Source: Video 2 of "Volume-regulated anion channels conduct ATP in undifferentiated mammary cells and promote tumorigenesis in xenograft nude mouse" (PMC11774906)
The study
The authors image ATP release in real time from breast cell lines and primary mammary epithelial cells during hypotonic stress, and test drugs, signalling molecules and gene knockdown.

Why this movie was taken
It shows the basic response of primary mammary epithelial cells from lactating mice, cultured on collagen gel, to 30% hypotonic solution (218 mosm). The medium contains luciferin-luciferase, which emits light where ATP is present. The single panel is a tilted 3D intensity profile of the field: height and colour both show luminescence, apparently from purple (low) through cyan to green and yellow (higher). Cells themselves are not shown. Images were taken at 2 Hz, usually averaged over six. The printed clock, apparently min:s, runs from 00:00 to 11:25, about 3 s per frame. The moment of solution change is not marked; no scale bar is visible in the frames seen.

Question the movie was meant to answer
How is ATP luminescence distributed over the culture, and how does it change in space and time, when hypotonic stress is applied?

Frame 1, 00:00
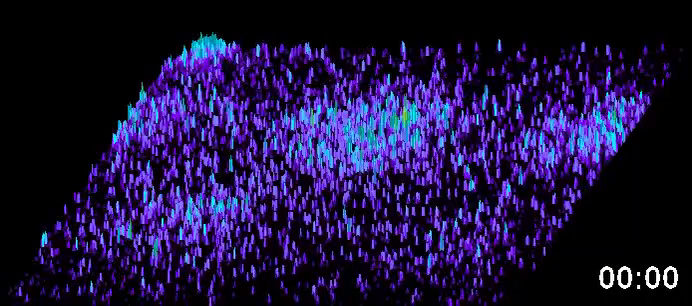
Mammary epithelial cells from lactating mice, the cells that make and secrete milk, are growing here on collagen gel. They hold millimolar ATP inside, while extracellular ATP is normally kept very low because little escapes and ectonucleotidases on the cell surface degrade it. In other epithelia, swelling or stretch lets ATP out through routes such as volume-regulated anion channels, hemichannels or vesicle exocytosis. The released ATP then acts on P2 receptors of the same and neighbouring cells, raising calcium and helping them recover volume. The experiment lowers osmolarity to 218 mosm, so water should enter and swell the cells, and luciferase in the medium reports where ATP reaches the outside.

At the start, the culture shows weak, uneven extracellular ATP. Most of the field gives only sparse, low spikes, many probably photon noise, but luminescence is denser in a broad central patch, in a patch at one side, in a weaker one toward the near side, and in a compact mound at the far corner. Clustering over such areas suggests local ATP above background, perhaps from groups of cells leaking it at rest, from a few damaged cells, or from mechanical disturbance during handling. Uneven cell density could also contribute. No strong burst is visible, so this looks like a baseline, although the solution change is unmarked.

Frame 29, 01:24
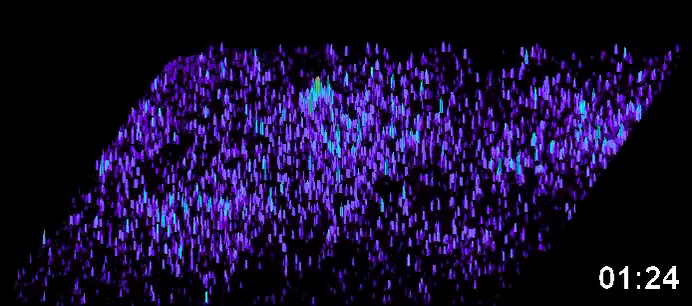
The culture is clearing the ATP it started with: the corner mound sinks into the background within about the first minute, and the broad central patch loses nearly half its luminescence and blurs at its edges, while the side and near patches weaken more slowly. A steady resting leak would have held these patches up, so a short release before recording, perhaps from handling or a few damaged cells, now seems the better explanation. The ATP is probably diffusing into the medium while ectonucleotidases on the cell surface degrade it; luciferase itself consumes little.

A small group of cells, or a single cell, then releases a little ATP near the edge of the fading central patch. A narrow spike appears there at 01:18, is strongest at 01:21 and is already lower and broader at 01:24. Several neighbouring positions brighten together and the signal spreads as it falls, which points to a brief local release rather than photon noise. Most of the culture shows no synchronous release, so either hypotonic solution has not arrived or swelling has not yet triggered a broad response.

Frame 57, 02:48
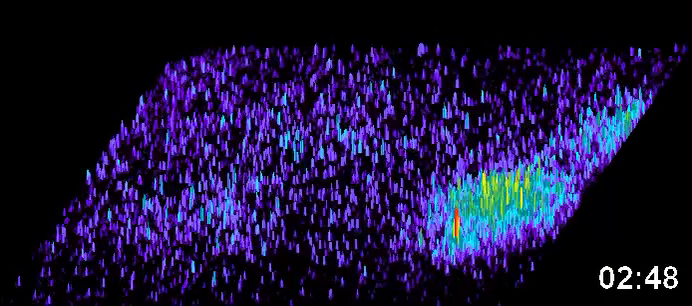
One small spot in the culture has released a large pulse of ATP, which is now spreading outward. A modest peak at 01:33 passes the top of the display scale by 01:36 and stays there until about 02:00, so its true maximum is unknown. The peak then falls steadily, and the base nearly doubles in width between 01:39 and 02:27. That is the pattern of a release lasting no more than about half a minute followed by diffusion, probably with some breakdown by ectonucleotidases; strong continued release should have kept a sharp centre. One cell or a tight cluster probably supplied it, either by opening an ATP pathway or by rupturing. Nothing yet shows that the solution has changed, so swelling need not be the cause.

The focus seen at 01:24 is only a faint blur by 01:33, so it was a brief release, and a similar small one flickers at the far corner from 01:30 to 01:42. From about 01:55 a weaker cloud builds and broadens at the side edge, apart from the main one. A narrow spike beside the main mound rises at 02:24, fades by 02:33 and is back by 02:39, staying through 02:48. Its return at the same place makes a chance detector hit unlikely; it is probably a fixed source that can release ATP again. Most of the culture stays quiet, so release is local and asynchronous.

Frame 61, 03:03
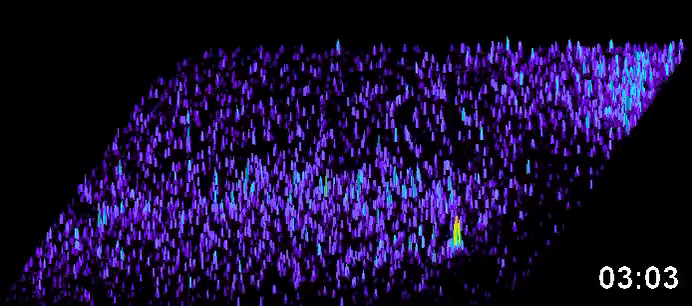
The medium over the culture has probably just been stirred or replaced, and this may be the hypotonic solution arriving. The main ATP cloud holds nearly steady until 02:57, is clearly weaker at 03:00 and is gone by 03:03, leaving its site darker than its surroundings. Diffusion had needed about a minute to broaden that cloud, and surface ectonucleotidases would not suddenly work so much faster, so flow and dilution fit better. A dim band of luminescence now crosses the middle of the culture, and the side cloud has shifted toward the far corner, as if dissolved ATP were carried along.

The narrow spike stays in place throughout, though lower, while dissolved ATP around it is swept off. It is therefore probably a cell or small cluster still releasing ATP faster than flow removes it.

If this is the solution change, both the large pulse at 01:36 and this narrow source began before swelling, so some cells release ATP, or rupture, without that stimulus. No culture-wide release has followed yet.

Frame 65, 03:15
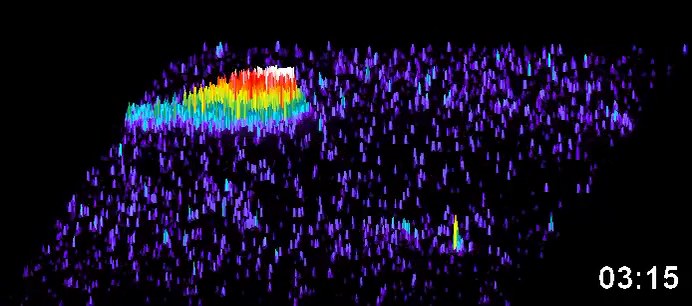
A second site in the culture has begun a strong ATP release within seconds of the apparent solution change, and the medium is carrying that ATP away in one direction. The site was quiet at 03:06, shows a steep local peak at 03:09 and exceeds the display scale by 03:12. By 03:15 the peak is still at that site, with a plume tapering from it to the nearest edge of the culture. Diffusion alone should spread ATP roughly evenly, so flow is the better explanation; a one-way relay of release between cells is possible but less likely. The still-saturated upstream end suggests that release continues.

Swelling or shear may have opened an ATP pathway in a few cells, although rupture would look similar. Elsewhere the central band and corner cloud thin out, supporting the washout suggested earlier. The narrow focus persists, so it remains a likely stationary source. Most cells still show no clear release.

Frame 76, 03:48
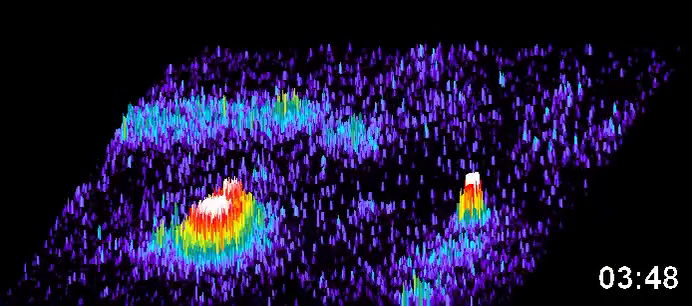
The mammary culture has moved from isolated releases to many separate ATP pulses, the response expected if hypotonic swelling is now triggering release. From 03:24 to 03:48 at least eight sites flare, most within seconds of each other, while much of the culture stays quiet. In primary mammary cells, earlier work reported just such intermittent, sharp peaks under hypotonic stress, while a blocker of volume-regulated anion channels suppressed only the slow, diffuse release of cell lines [PMC8401269]; another route is therefore more likely here. Spikes like these can also come from fragile cells bursting, as in lung A549 cells [PMC8307140].

In the most active cluster, a modest pulse at 03:27 fades, a close neighbour saturates the display at 03:33, and a second peak at or near the first site follows by 03:36; their clouds then merge. ATP acting on neighbours' P2 receptors could link them, but cells swelling at slightly different times would look the same. One site saturates only at 03:48, so recruitment continues.

The new clouds widen without directional plumes, and the earlier plume settles into a fading band, so flow has probably stopped and diffusion dominates. The narrow focus almost disappears at 03:18–03:21, then fires again at the same place at 03:24 and spreads into a low cloud, so its release is intermittent.

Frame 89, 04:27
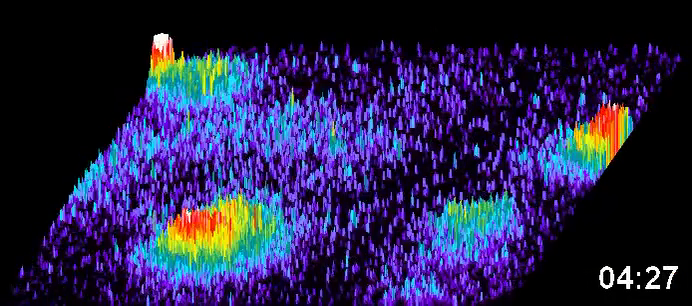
The mammary culture keeps releasing ATP as short, local pulses, with new sites joining and active sites firing again. By 03:54 a site at the culture's edge is saturated and a far-corner site is just starting. The corner pulse saturates by 03:57, then from about 04:06 sinks and widens as its ATP diffuses, whereas the edge site stays saturated until nearly 04:20, suggesting longer or repeated release there.

The site that saturated at 03:48 decays by 04:00, then rises at nearly the same place at 04:06 and saturates again by 04:09. Just beside it, the narrow focus that last fired at 03:24 shoots up again at 04:12. Lysis of one cell would empty it only once, so these returns favour a pathway that reopens, although close neighbours could also be responsible. The main cluster gains a fresh peak on one flank at 04:12, and a sharp one rises beside the fading corner cloud at 04:24, saturating by 04:27. ATP had already spread there, so P2-receptor triggering is possible, but most of the area under the clouds shows no new peak, and staggered swelling also fits.

Dark gaps between clouds are filling with weak luminescence, and luminescence over the whole culture rises by more than half, so ATP is probably accumulating faster than ectonucleotidases and dilution remove it.

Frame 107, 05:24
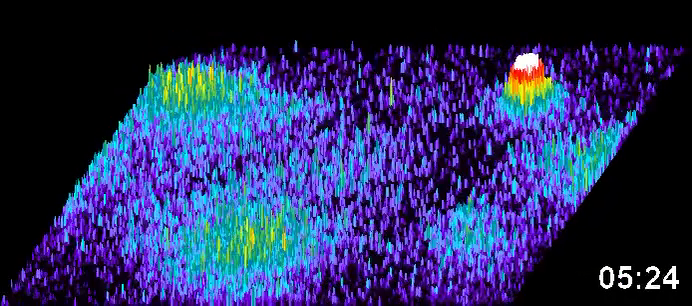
The culture's ATP response is slowing: the established sites stop firing and their ATP spreads out, while only a few new sites join. The corner site stays saturated until about 04:50, then sinks into a broad mound. The main cluster and the edge cloud decline steadily without fresh peaks. A small mid-field release begins at 04:30 and blurs into the background within about half a minute. Cells may be recovering volume or closing their ATP pathways, though local depletion of releasable ATP would look similar.

A late site fires in an otherwise quiet area: a modest release is clear by 05:00, holds nearly level for about 15 seconds, then saturates the display at 05:21. This stepwise rise could be repeated opening in one cell, a second cell nearby, or leakage before rupture. No dense cloud had reached this site, so a large ATP wave from neighbours was probably not the trigger; delayed swelling fits better.

Luminescence still fills the gaps between the two largest clouds. Because the peaks fall while luminescence over the whole culture changes little until the late site fires, this is probably mostly redistribution of ATP already released.

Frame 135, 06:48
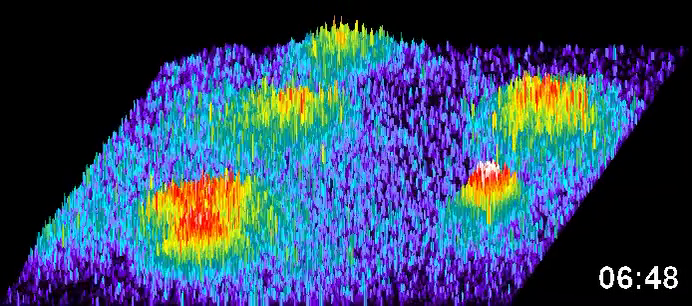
The mammary culture enters a second wave of ATP release after the lull around 05:00. New cells or small groups mostly drive it: a focus beside the old main cluster at 05:39 becomes a pair of peaks by 05:42, when a mid-field site is also active. By 05:57 a steep peak stands on that site's flank and a saturated one at the far edge. One member of the pair strengthens again from about 06:06. At 06:24 a further peak stands next to the pair, already saturated, and at 06:33 another appears beside a faint old cloud and stays near the top of the scale to 06:48.

Several releases thus begin next to recent ones, seconds to tens of seconds later. Spreading ATP may be recruiting neighbours through P2 receptors, but the isolated far-edge release and the lack of peaks beneath many clouds suggest that delayed swelling or patches of sensitive cells also matter.

The late site stays saturated for roughly a minute, until about 06:27, implying prolonged or repeated release, before sinking into a broad mound. Luminescence over the whole culture nearly doubles and weak signal now fills much of the formerly dark gap, so extracellular ATP is probably accumulating again.

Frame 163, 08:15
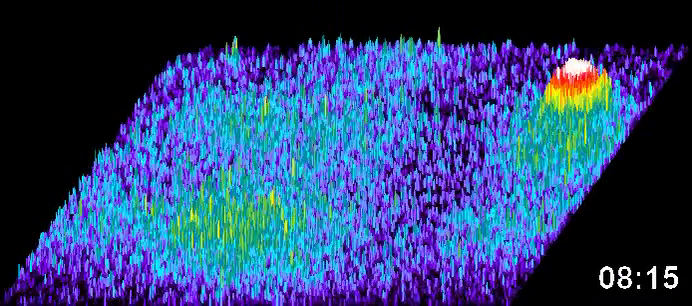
The mammary culture's second wave of ATP release is ending, and nearly all sites are quiet. The focus still near saturation at 06:48 has lost its sharp peak by 07:06, and through 07:57 the other clouds sink and blur without clear new peaks. The large merged cloud fades most slowly, as expected when diffusion must empty a wider area.

The dark gap gets no brighter and luminescence over the whole culture falls by about a quarter, so the accumulation of the preceding minute has stopped. Ectonucleotidases and diffusion up into the medium are probably now removing ATP faster than cells supply it.

One new release, saturated by 08:00, starts on the flank of a fading cloud and is still saturated but over twice as wide at 08:15, so ATP may still be escaping there. It shows that luciferase still responds. Because nearby ATP had been falling for over a minute, a fresh wave from neighbours is an unlikely trigger; delayed opening of an ATP pathway, or late rupture, fits better.

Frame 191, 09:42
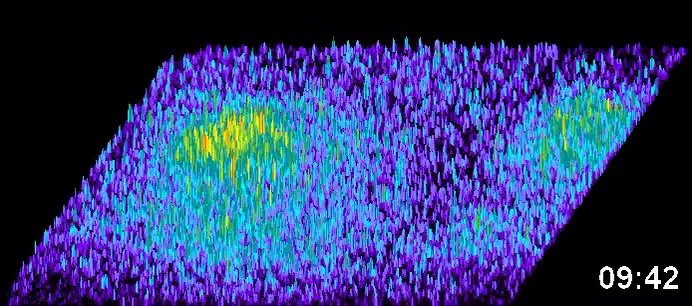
The mammary culture is in a sparse tail of its response, with one more cell or small group releasing ATP while the rest stay quiet. Across the field from the 08:15 site, a spot with only weak luminescence saturates the display within 3 seconds, at 08:24. It stays saturated at 08:42 and just reaches saturation until about 09:05, while its base more than doubles in width. From about 09:10 it sinks into a broad mound, so release has probably slowed or stopped, leaving diffusion and ectonucleotidases to clear the ATP.

The 08:15 site falls below saturation by 08:30 and becomes a low cloud by about 09:15, so release there has probably ended too. The gap between the two sites stays dark, which argues against an ATP wave linking them. Independent, delayed opening of ATP pathways fits better, although late rupture could give either single pulse. The older merged cloud keeps fading, so these isolated releases do not sustain ATP across the culture.

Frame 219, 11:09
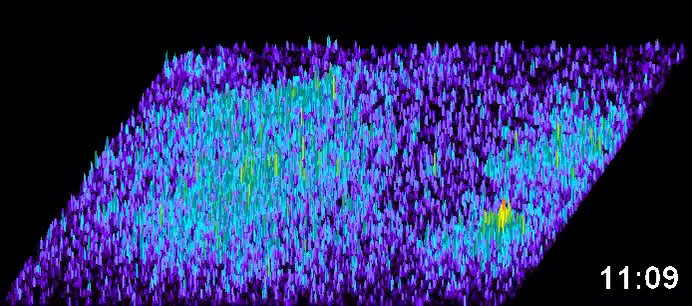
The mammary culture is still in its sparse tail, with two more cells or small groups releasing ATP while the older clouds clear. The large mound left by the 08:24 release loses its bright centre by about 10:09 and flattens into a wide haze, so its source has probably closed and diffusion and ectonucleotidases are removing the ATP.

A quiet spot on that haze's far margin starts to rise at 10:15 and just reaches the top of the display at 10:18. It keeps a definite peak for about half a minute while its base widens, then drops toward the level of the haze by 10:54, so release there was short but probably not instantaneous. Across the dark gap, a weak patch persists without clear decay, and a small focus emerges within it by 10:54. It peaks at 11:00 and again at 11:06 and is already lower at 11:09, as if release there flickers. A slow leak may have preceded it, though leftover ATP is possible.

Neither site was met by a visible fresh ATP wave, so delayed local opening still fits better than a relay. Some cells can evidently release ATP about eight minutes after the apparent solution change.

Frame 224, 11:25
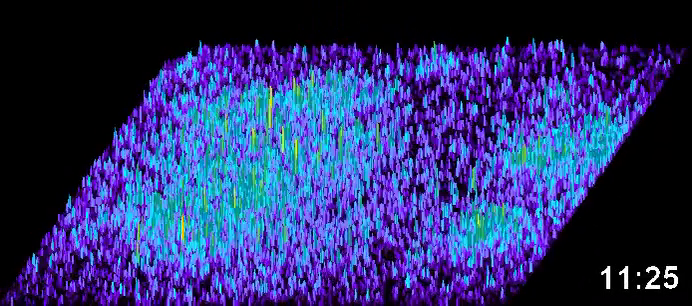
The culture ends the recording with its latest ATP release closing down and no new site firing. The small focus, already falling at 11:09, has lost its sharp peak by 11:12, and by 11:25 only a low, blurred patch remains. A modest release lasting about 15 to 20 seconds leaves little ATP, which diffusion, helped by ectonucleotidases, can quickly level.

The wide haze and the weak patch near the opposite edge barely change over these 16 seconds. Diffusion empties such broad areas slowly, though a low leak from cells beneath them could also help hold them up. The gap between them stays dark, so the two ATP pools remain separate.

Extracellular ATP is therefore still patchy more than eight minutes after the apparent solution change. Across the movie, the response is a set of local, asynchronous pulses rather than one culture-wide wave, probably because cells differ in when their swelling-sensitive pathways open, although rupture of some cells cannot be excluded.

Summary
Mammary epithelial cells hold millimolar ATP and normally keep extracellular ATP low. In other epithelia, swelling releases ATP through channels or vesicles, and the ATP acts on P2 receptors until ectonucleotidases and diffusion remove it. Here the culture began with weak, patchy ATP that partly cleared by 01:24. A few sites released ATP early, one of them a large pulse at 01:33–02:00. At 03:00–03:03 its cloud vanished abruptly, probably because hypotonic solution was being added, and a directional plume followed at 03:09–03:15. From 03:24 many cells or small groups released ATP asynchronously, each site forming a steep peak that sank into a broad cloud as release slowed and ATP diffused. Activity fell by about 05:00, rose again from 05:39 to 06:48, then thinned to isolated pulses at about 08:00, 08:24, 10:18 and 10:54. By 11:25 only low, patchy ATP remained. Earlier work reports the same intermittent, sharp pattern in primary mammary cells under hypotonic stress, with volume-regulated anion channels serving mainly the slow, diffuse release of cell lines [PMC8401269]. Delayed, local opening of another swelling-sensitive pathway is therefore a likely explanation, but rupture of fragile cells remains a real alternative.

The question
The movie answers partly. The distribution is clear: ATP luminescence comes from separate foci, with silent areas between them, rather than rising uniformly or crossing the culture as one wave (04:27, 08:15). Its course is also clear: local pulses multiply after 03:24, spread into clouds, return in a second wave, and leave a patchy haze brighter than at the start (00:00 versus 11:25). The link to hypotonic stress is suggestive: about five sites were active in the first three minutes, against about fifteen between 03:09 and 04:30. But the solution change is unmarked and only inferred near 03:00, a large pulse preceded it, and there is no isotonic control. Cells are not shown, so individual sources cannot be identified, and saturated peaks hide maximum concentrations.

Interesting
First, some sites release ATP repeatedly. The narrow focus fires at 02:24, from 02:39, at 03:24 and at 04:12, always at the same place, and a neighbour saturates at 03:48 and again at 04:09. This suggests pathways that reopen rather than a single cell bursting. I am moderately sure, because each focus could hold several cells. Single large pulses elsewhere could still be lysis, which gives similar spikes in A549 cells [PMC8307140]. Imaging cell outlines and a membrane-integrity dye alongside luminescence would test this.

Second, later releases lie roughly near early ATP patches: the far corner, the side edge and the near side carry ATP at 00:00 and strong peaks at 04:27. Some cells may be predisposed to release, by stretch, density or differentiation state. My confidence is low, since the match is loose, sites are many, and the central patch gave only modest peaks. Repeated challenges with cell-state staining afterwards would help.

Third, release came in two bursts, with new sites often beside recent ones (05:39–06:48). P2-receptor recruitment could contribute, but most of the area beneath clouds gave no new peak. The timing is clear, the cause uncertain. Apyrase would remove the ATP signal itself, so P2 antagonists, paired with calcium and cell-volume imaging, are better tests.

